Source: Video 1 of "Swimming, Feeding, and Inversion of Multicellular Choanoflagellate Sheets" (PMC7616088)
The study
The authors build fluid-dynamical and mechanical models of Choanoeca flexa, a choanoflagellate that forms curved sheets of cells joined by the tips of their microvilli, without extracellular matrix. Each cell has one flagellum. Sheets exist in two forms of opposite curvature: flag-in (flagella point towards the centre of curvature) and flag-out (the reverse). Live imaging supplies numbers for the models.

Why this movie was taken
Videos 1 and 2 were used to measure flagella in the two forms; this one is taken to be the flag-in sheet, as the supplement pairs flag-out with Video 2. It is a single greyscale panel with no colour marker visible; the optical method is not given in the text available. The authors thank colleagues for high-speed imaging. There are 484 frames; the frame interval is not known. A small stamp at top left carries a date in July 2022 and a clock too small to read reliably. No scale bar is visible in the frames shown.

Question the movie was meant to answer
How do the flagella of cells in a sheet of this form move, and what are their dimensions and beat characteristics?

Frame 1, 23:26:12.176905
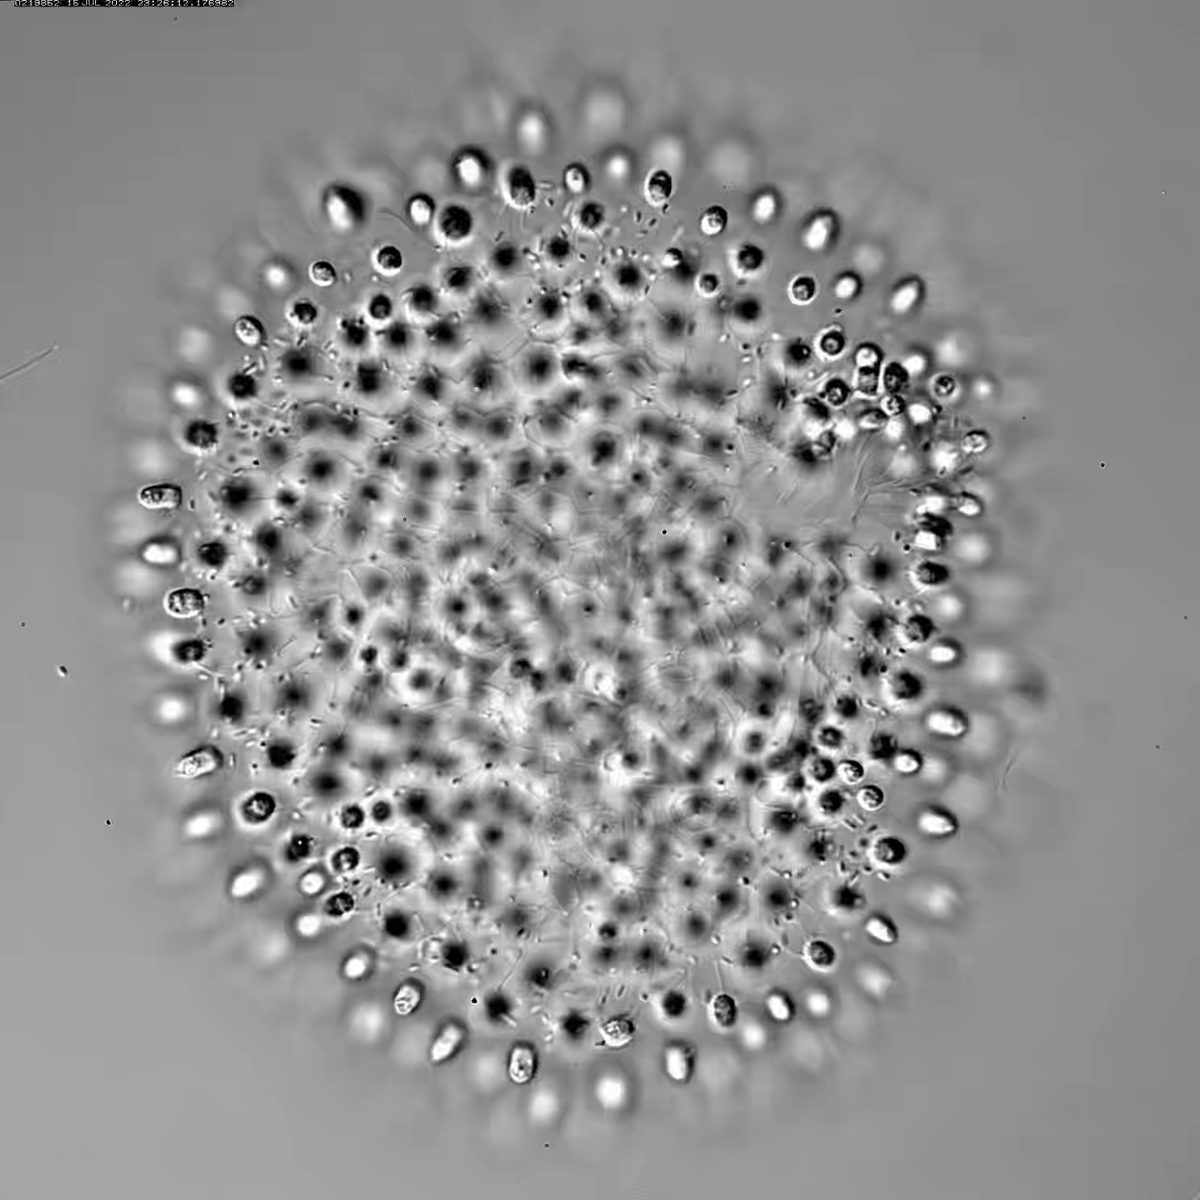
Choanoeca flexa is a colony of choanoflagellates, the closest living relatives of animals, in which each cell carries one flagellum ringed by a collar of actin-filled microvilli. Neighbouring cells join only at their microvillar tips, with no matrix, so the collars themselves form the sheet. From other work, each beating flagellum drives water away from its cell body, drawing fluid through the collar, where bacteria are trapped and then engulfed. In the flag-in form the flagella face the concave side, which favours feeding over swimming; actomyosin contraction at the collar base, triggered for instance by loss of light, inverts the sheet to the faster-swimming flag-out form.

Here the colony appears to be in the relaxed flag-in state: the ovoid cell bodies stand around the outer rim, and cells deeper in lie at other focal depths, as expected of a curved cup. Thin lines meet in polygons between the cells, probably joined collar edges. Small rods sit just inside the rim bodies, where collars should be, and are probably bacterial prey. Fine curved filaments cross a gap in the sheet near one edge, probably flagella. The following frames can test whether they beat, and with what waveform, wavelength and frequency; one frame cannot.

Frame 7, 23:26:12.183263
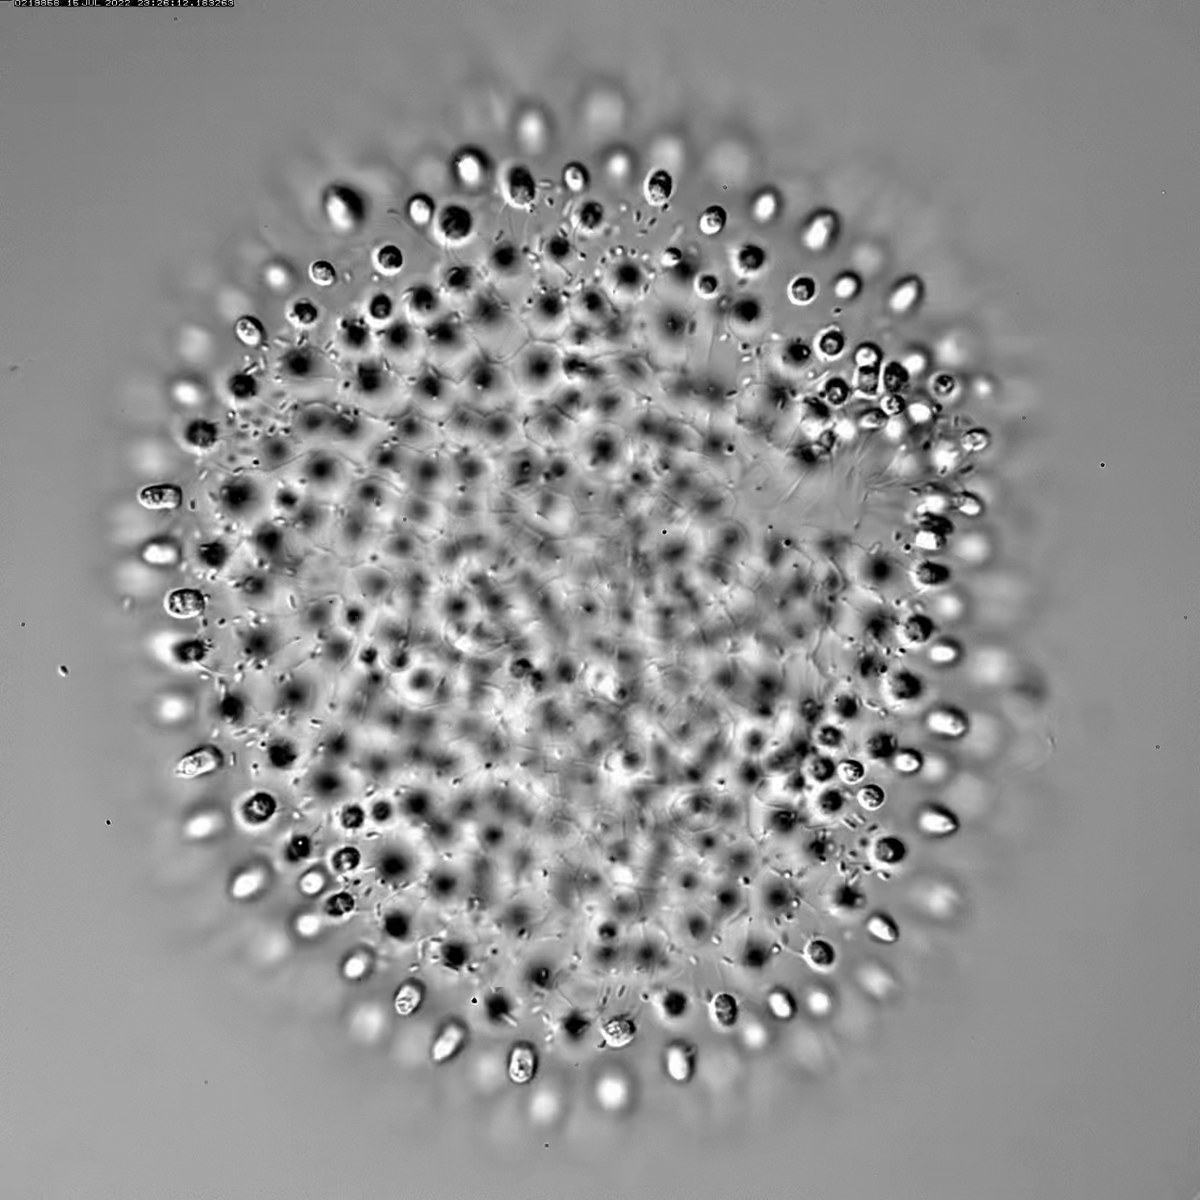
The flagella are beating while the sheet that carries them holds still. In the 6.3 ms since the last view, the fine filaments spanning the gap changed their curvature and position, while the cell bodies around them and along the rim stayed essentially in place. This supports reading the filaments as active flagella. Dynein motors sliding the axonemal microtubules past one another probably drive these bends.

Choanoflagellate flagella typically beat at tens of hertz, so this interval probably covers only a fraction of one cycle. Overlapping filaments keep me from following one bend from base to tip, so wave direction and frequency remain open.

The unchanged rim shows no inversion, as expected: in other work, actomyosin-driven inversion takes seconds. Many rods beside the rim cells also keep their positions, which fits prey held on collars, though milliseconds are too short to tell capture from slow drift.

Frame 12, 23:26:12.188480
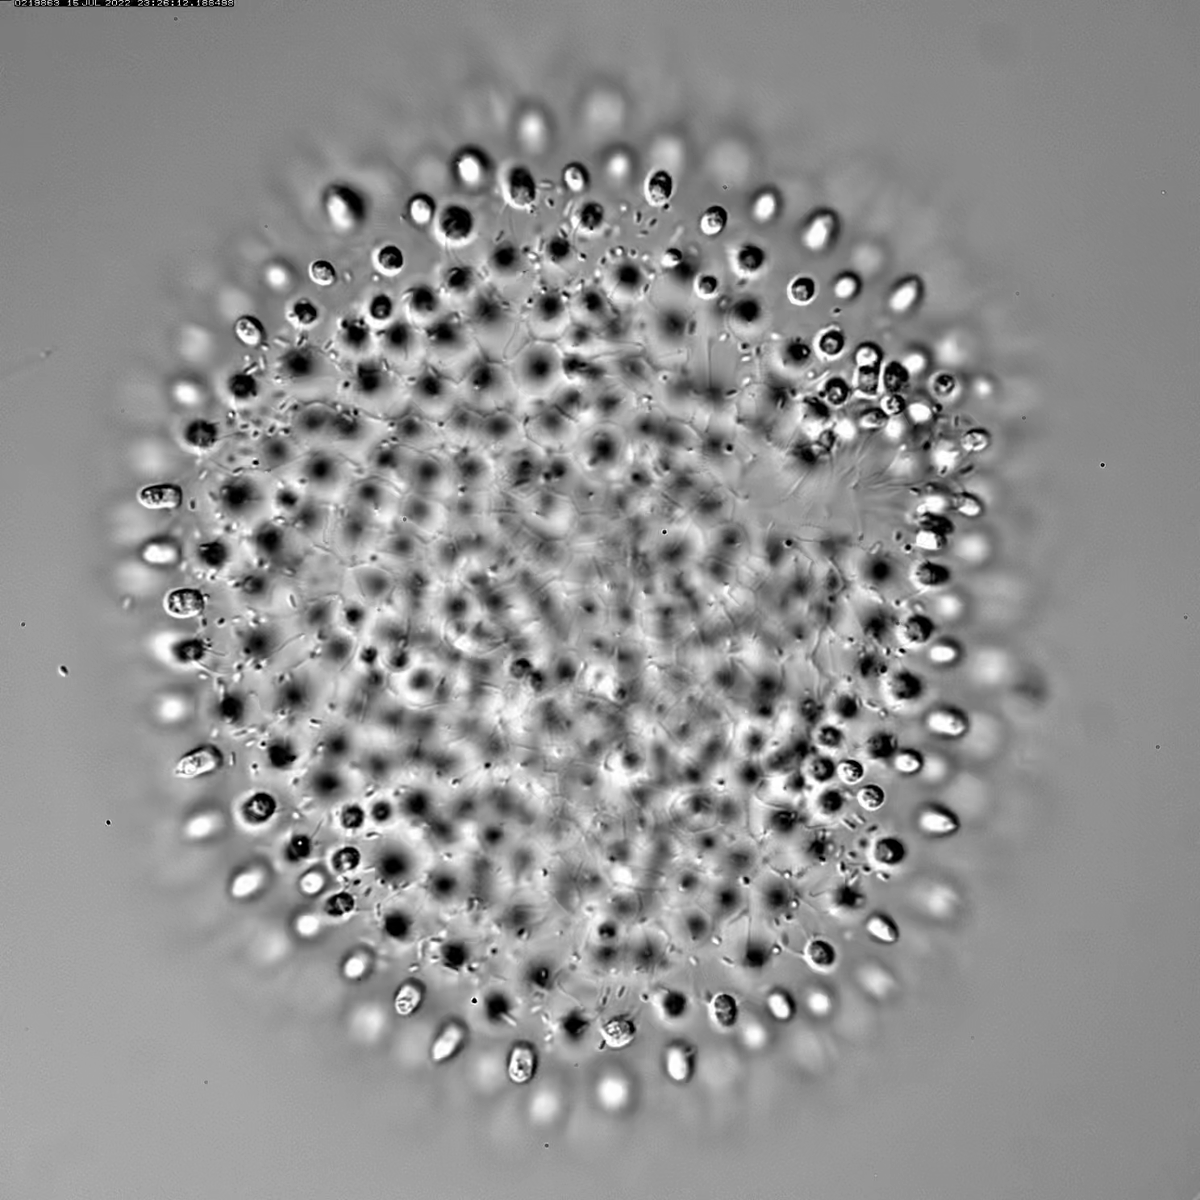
The flagella keep beating against a sheet that stays almost still. Over these 5.2 ms, the filaments crossing the gap near the edge fanned into a different set of curves, while cell bodies kept their places. In a smaller opening toward the upper rim, one nearly straight filament, barely visible at the start, has come clearly into focus, probably another flagellum. The thin polygonal lines between cells also kept their junctions, which strengthens the reading of them as linked collars, passive on this timescale, in contrast to the motor-driven flagella.

Any recoil is tiny: rim cells typically shifted by less than about 1% of their own length. At this scale viscosity dominates, so each flagellum's push is probably balanced at once by drag and by neighbours pulling through microvillar contacts. Flagella pointing in different directions around the cup would also partly cancel each other's thrust, leaving their work mainly to pump water through the collars. No flow is visible directly, however.

At about 1 ms per recorded frame, a beat of tens of hertz would be well sampled. I still cannot follow one filament through a full cycle, so frequency and synchrony between cells remain open.

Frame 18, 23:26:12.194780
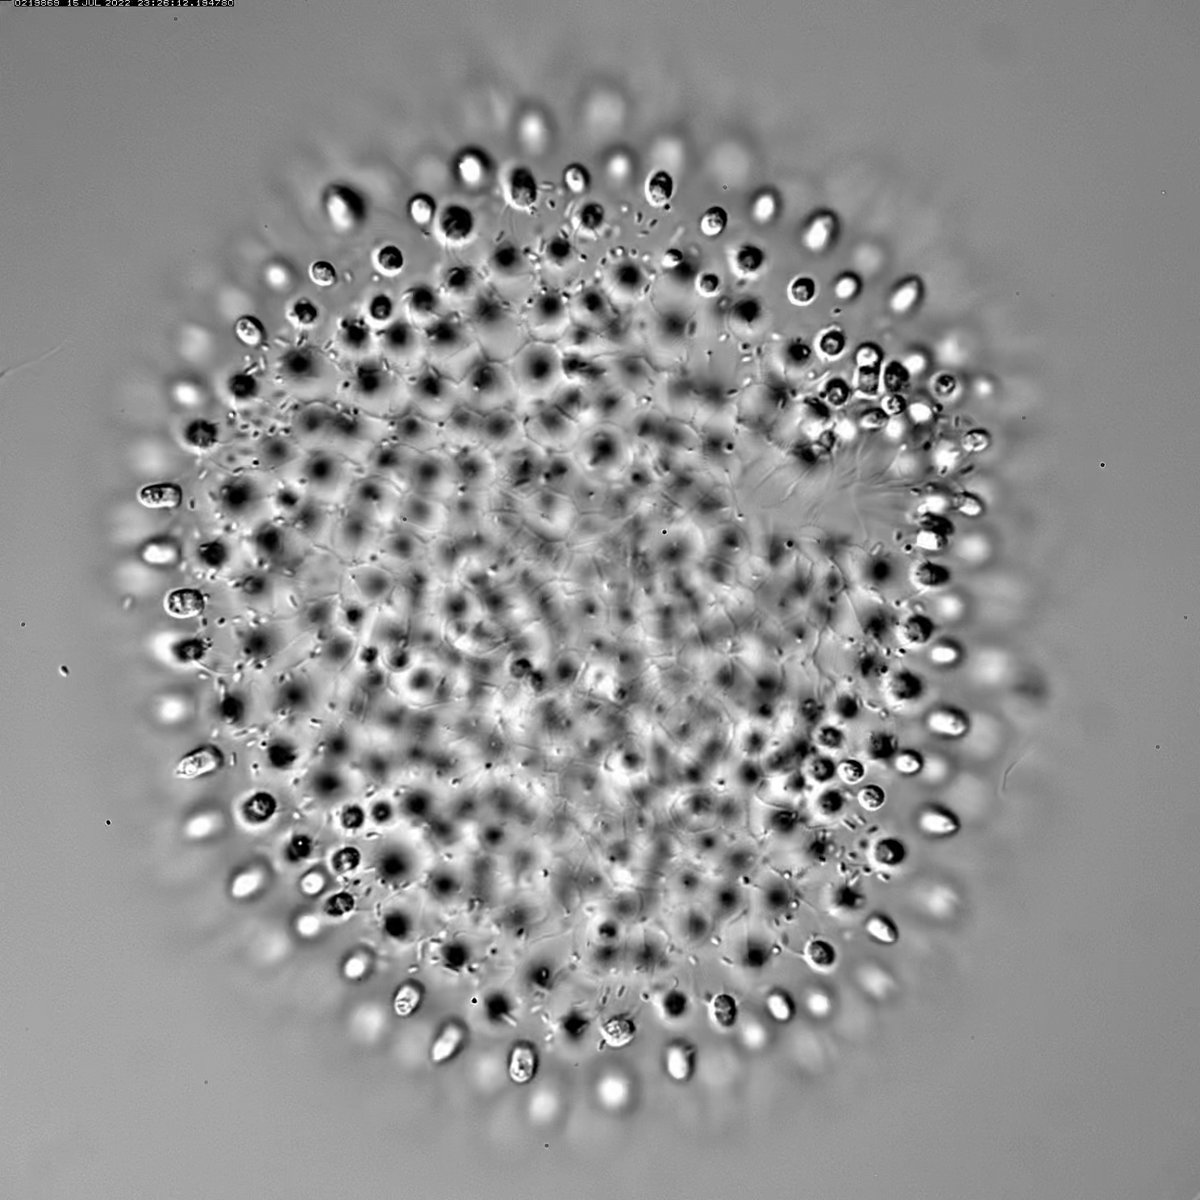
The flagella go on bending while the collar-linked sheet holds its shape, so about 18 ms of beating has now produced no detectable change in curvature. In the main gap, the filaments nearest the sheet interior now form more distinct oblique curves, while those beside the rim cells still fan inward. Flagella pointing inward from the rim fit the flag-in form.

In the upper opening, the nearly straight filament has largely faded, leaving a dark point near its rim end, though the cells around it stayed put. The flagellum has probably swung out of the focal plane and now crosses it steeply at that point. A single focal plane then misses part of each beat, making lengths and amplitudes measured here minimum values.

A thin curved filament lies just outside the rim on the gap side, where pieces of one were visible in the first milliseconds and lost in the last view. It has therefore come back into focus rather than newly arrived. It could belong to an out-of-focus colony cell or a separate cell; its base is not visible, so it does not yet challenge the flag-in reading.

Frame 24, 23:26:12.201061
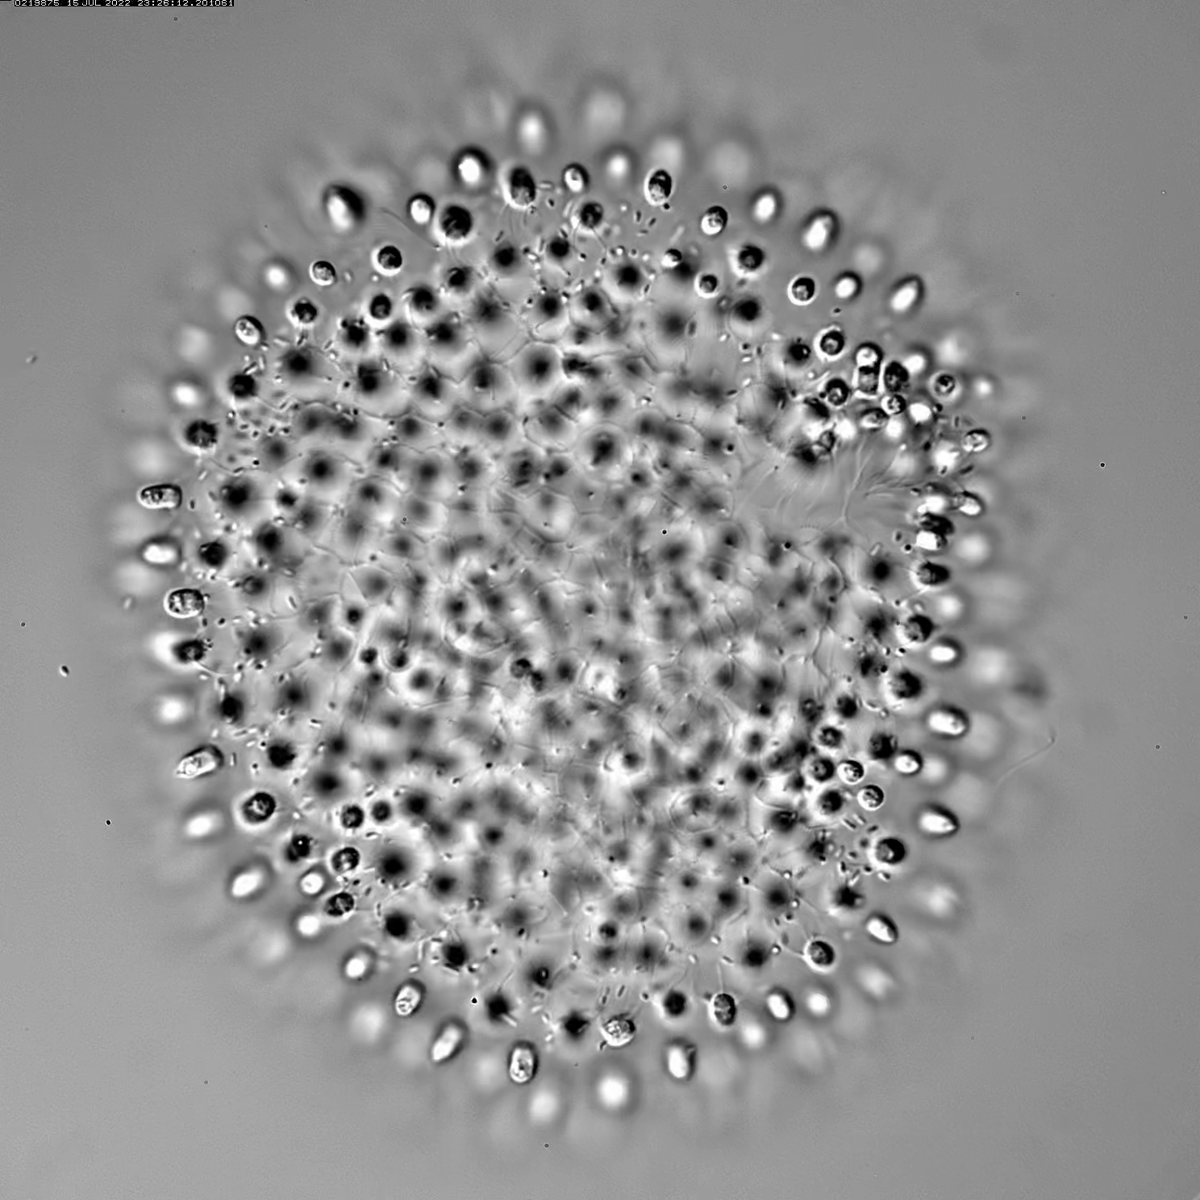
Flagella keep beating across the gap, and several near the rim now curve together. Over 6.3 ms their spread-out curves drew into a tight sheaf that arcs from the rim cells toward the middle of the gap, and the gathering developed gradually rather than in a jump. Close-packed flagella can be coupled through the fluid they move, so this could be brief alignment of their beats. It could equally be unsynchronised flagella crossing in projection, and one convergence cannot separate the two.

In the upper opening, one flagellum has now been through about a full cycle: faint at the start, clear midway, and faint again after 24 ms, which suggests roughly 40 Hz. During this interval the point where it crosses the focal plane moved from the rim side toward the interior, as expected of a bend travelling from a base near the rim toward the tip.

The filament outside the rim also changed shape and now reaches farther outward, so it is probably a beating flagellum rather than inert debris, though its base is still hidden. A thin curved filament has come into view between two rim cells on the opposite upper edge, probably another flagellum swinging into focus. The cell bodies, junction lines and most rods beside the rim stayed put.

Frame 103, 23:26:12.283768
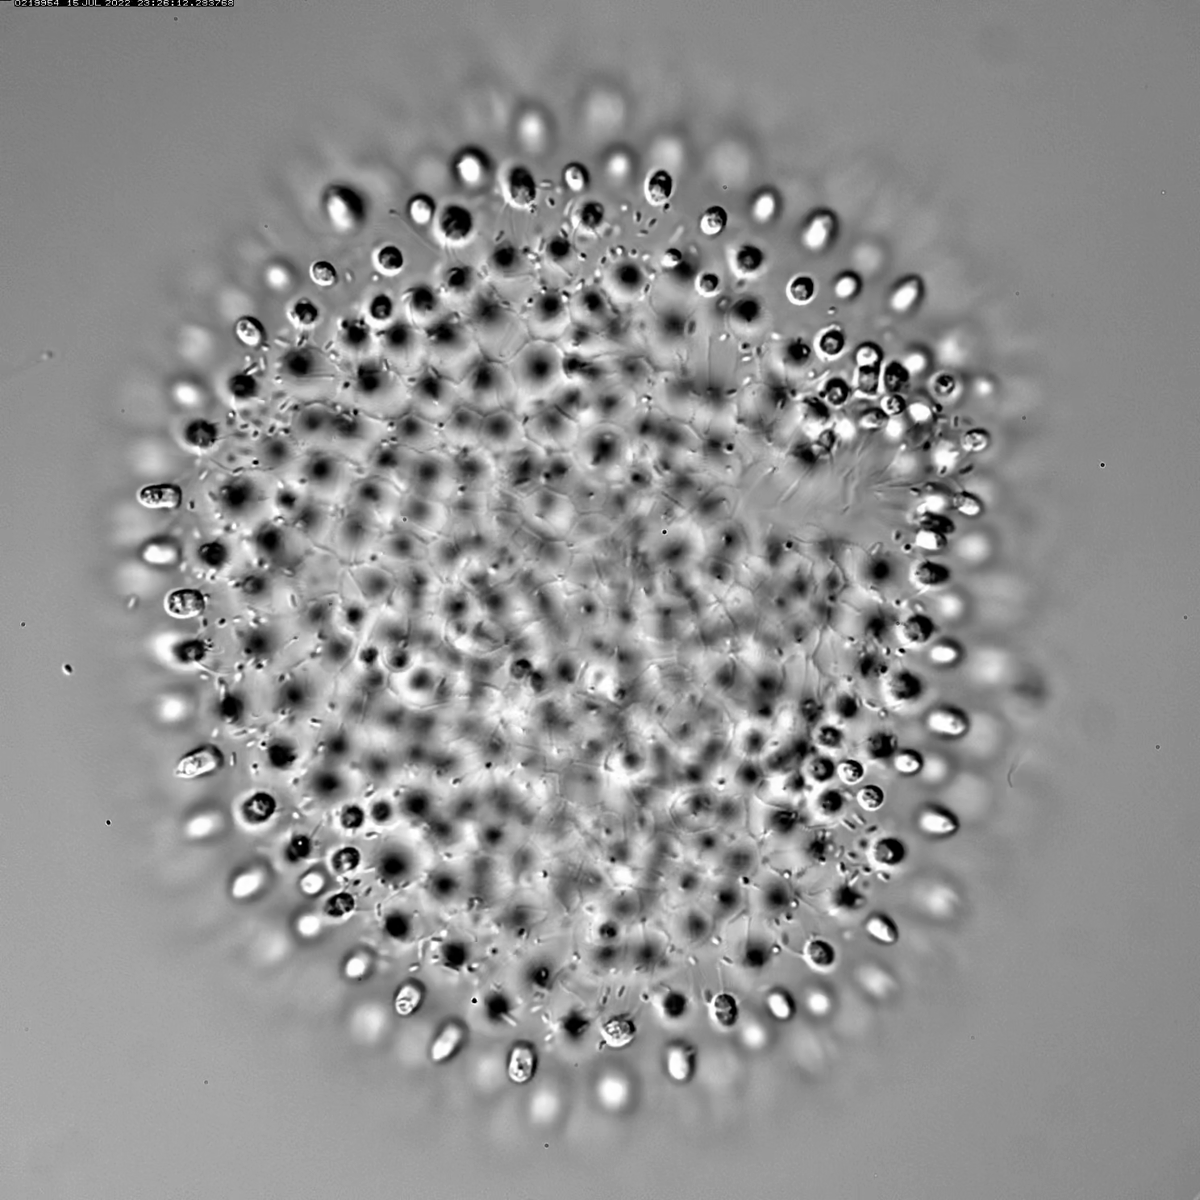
The flagella have kept beating for about 107 ms in all, and one can now be read as a travelling wave. In the upper opening, a single flagellum's focal-plane crossing ran from the rim side to the interior again and again over these 83 ms, every 25 ms or so, a beat of about 40 Hz. Each bend advanced roughly one and a half cell lengths per beat. If, as is usual in choanoflagellates, the wave runs from base to tip, this flagellum points into the cup, as the flag-in form requires. The flagella in the main gap no longer form one sheaf but lie as separate oblique curves, so the gathering was not lasting alignment.

The sheet's curvature is unchanged. The rim cells, their linked collars and nearly all the rods beside them kept their places to within a few per cent of a cell length, so the rods are probably held on the collars.

The first hint of flow appears outside the sheet. Along the flank opposite the gap, a particle and a small rod each shifted toward stationary rim cells by about a tenth of a cell length. Inward drift is expected if flagella push water into the cup and draw replacement water through the collars from outside. However, either could be a swimming bacterium, so this is suggestive only.

